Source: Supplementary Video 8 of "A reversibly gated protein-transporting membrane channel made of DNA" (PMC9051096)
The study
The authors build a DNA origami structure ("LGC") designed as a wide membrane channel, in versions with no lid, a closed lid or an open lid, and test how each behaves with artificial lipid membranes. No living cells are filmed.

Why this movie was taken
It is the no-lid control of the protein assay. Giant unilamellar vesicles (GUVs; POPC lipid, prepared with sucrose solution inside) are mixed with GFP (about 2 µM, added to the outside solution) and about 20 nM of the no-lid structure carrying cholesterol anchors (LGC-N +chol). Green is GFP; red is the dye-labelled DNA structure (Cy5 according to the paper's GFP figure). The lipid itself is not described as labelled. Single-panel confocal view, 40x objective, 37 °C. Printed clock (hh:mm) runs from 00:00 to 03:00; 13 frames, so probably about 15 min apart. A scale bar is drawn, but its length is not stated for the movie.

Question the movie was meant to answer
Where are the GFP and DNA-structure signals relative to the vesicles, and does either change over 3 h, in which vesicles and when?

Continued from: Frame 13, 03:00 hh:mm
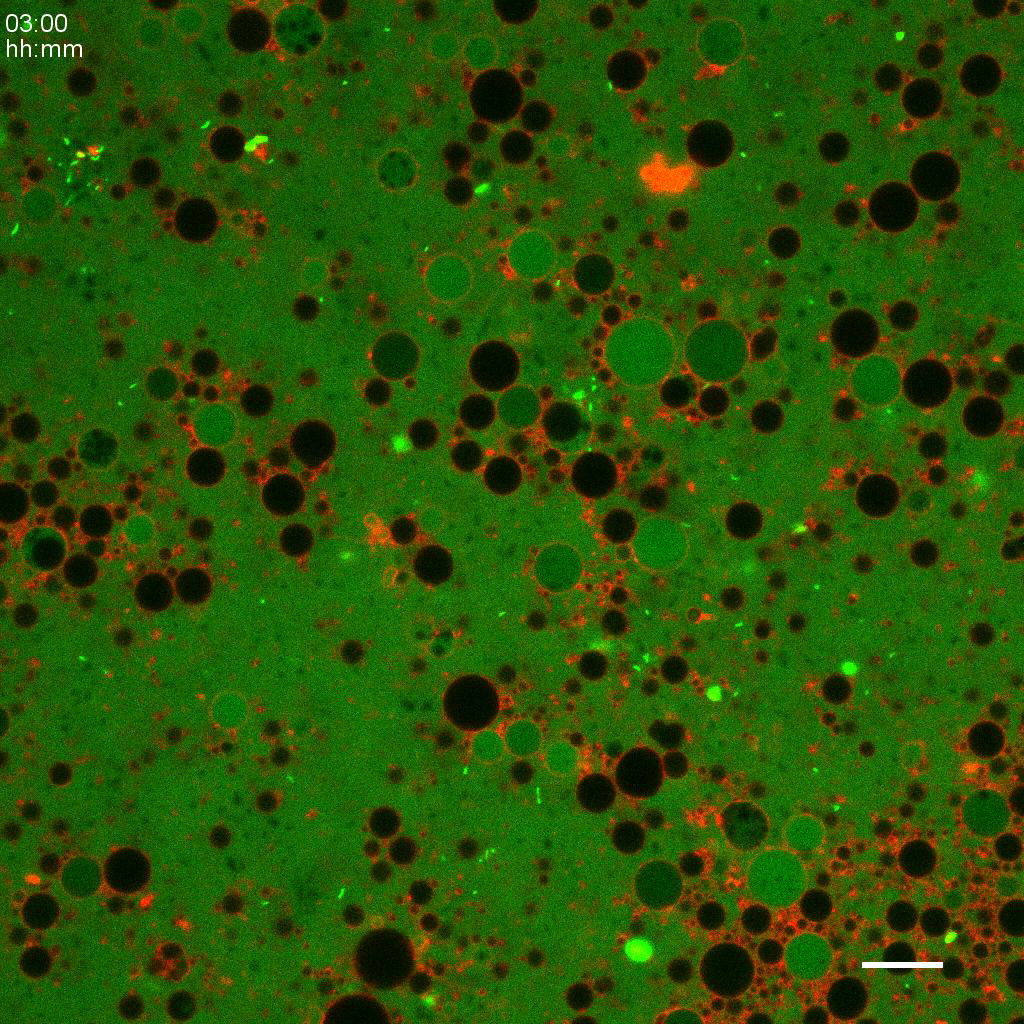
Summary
Each vesicle is a POPC bilayer enclosing sucrose, which GFP should cross only through a pore or defect. The no-lid DNA structure anchors by cholesterol and is meant to supply that pore. At 00:00 nearly all sharp lumens excluded GFP, and the structure showed only faint rims and clumps. By 00:45 rims were clearer on many vesicles, yet large lumens stayed dark, so binding came before detectable passage; another large DNA channel also binds vesicles at once and perforates them after a lag (PMC5036142). One vesicle had filled by 01:00 and several more by 01:15. New leaks then appeared one vesicle at a time until 03:00, when about four in ten of the larger vesicles had opened. The first of the big central pair opened by 01:45 and its partner by 02:15; the first reached bath level, while the partner stalled near three-quarters. Leaking vesicles stayed round and rimmed but typically shrank by about 4% in radius as GFP entered, which suggests that opening released tension. One vesicle near the lower-left edge deformed by 02:45 and had apparently burst by 03:00. Most rimmed vesicles still excluded GFP, so effective opening was much less common than binding.

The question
The movie answers the question about location and timing clearly, but the mechanism only partly. GFP begins outside (00:00, 00:45), enters a few vesicles from about 01:00, and has reached many more by 01:45, 02:15 and 03:00. The structure's signal gathers at vesicle rims and in clumps between vesicles, strengthening through 03:00, and it marks dark and filled vesicles alike; almost none appears inside filled lumens. Rim brightness at 00:45 is at best a weak guide to which vesicles will leak. This movie alone cannot show whether GFP passes through the channel itself or through lipid defects around inserted or clustered structures. The paper's other movies help: with the lid closed, rims are at least as clear but nearly all vesicles of this size stay dark, and with the closed, cholesterol-free structure there are neither clear rims nor new filling. That favours the open channel as the main route, with one movie of each as the limit. The bath GFP signal also fades, so lumens should be compared with the bath in the same frame.

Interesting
1. Openings differ between vesicles. Some lumens stop part-filled, such as one left of the centre that stays near 40% from 01:15 to 03:00; some climb steadily for over an hour; and one near the middle holds near 38% and then steps to nearly 70% between 02:00 and 02:15. Paths may close, clog or reseal, and reopen. I am sure of the time courses, but not of their cause. Bleaching GFP inside stalled and filled vesicles and measuring recovery would show whether a path remains open.

2. Nested vesicles stay dark inside GFP-filled hosts (02:15, 03:00). The outer opening probably passes GFP but too little structure to open the inner membranes, in keeping with the lack of structure signal in filled lumens. I am moderately sure, since inner rims are hard to resolve. Labelled lipid, with dextrans of graded size outside, would identify the inner membranes and measure the cutoff.

3. Several slack vesicles round up before or without leaking (00:00 to 00:45), and membranes draw in when they open. Osmotic tension could promote insertion or defects; that it drives opening is a guess. Varying the osmotic difference, with and without structure, while measuring membrane fluctuations, vesicle size and leak times would test it.

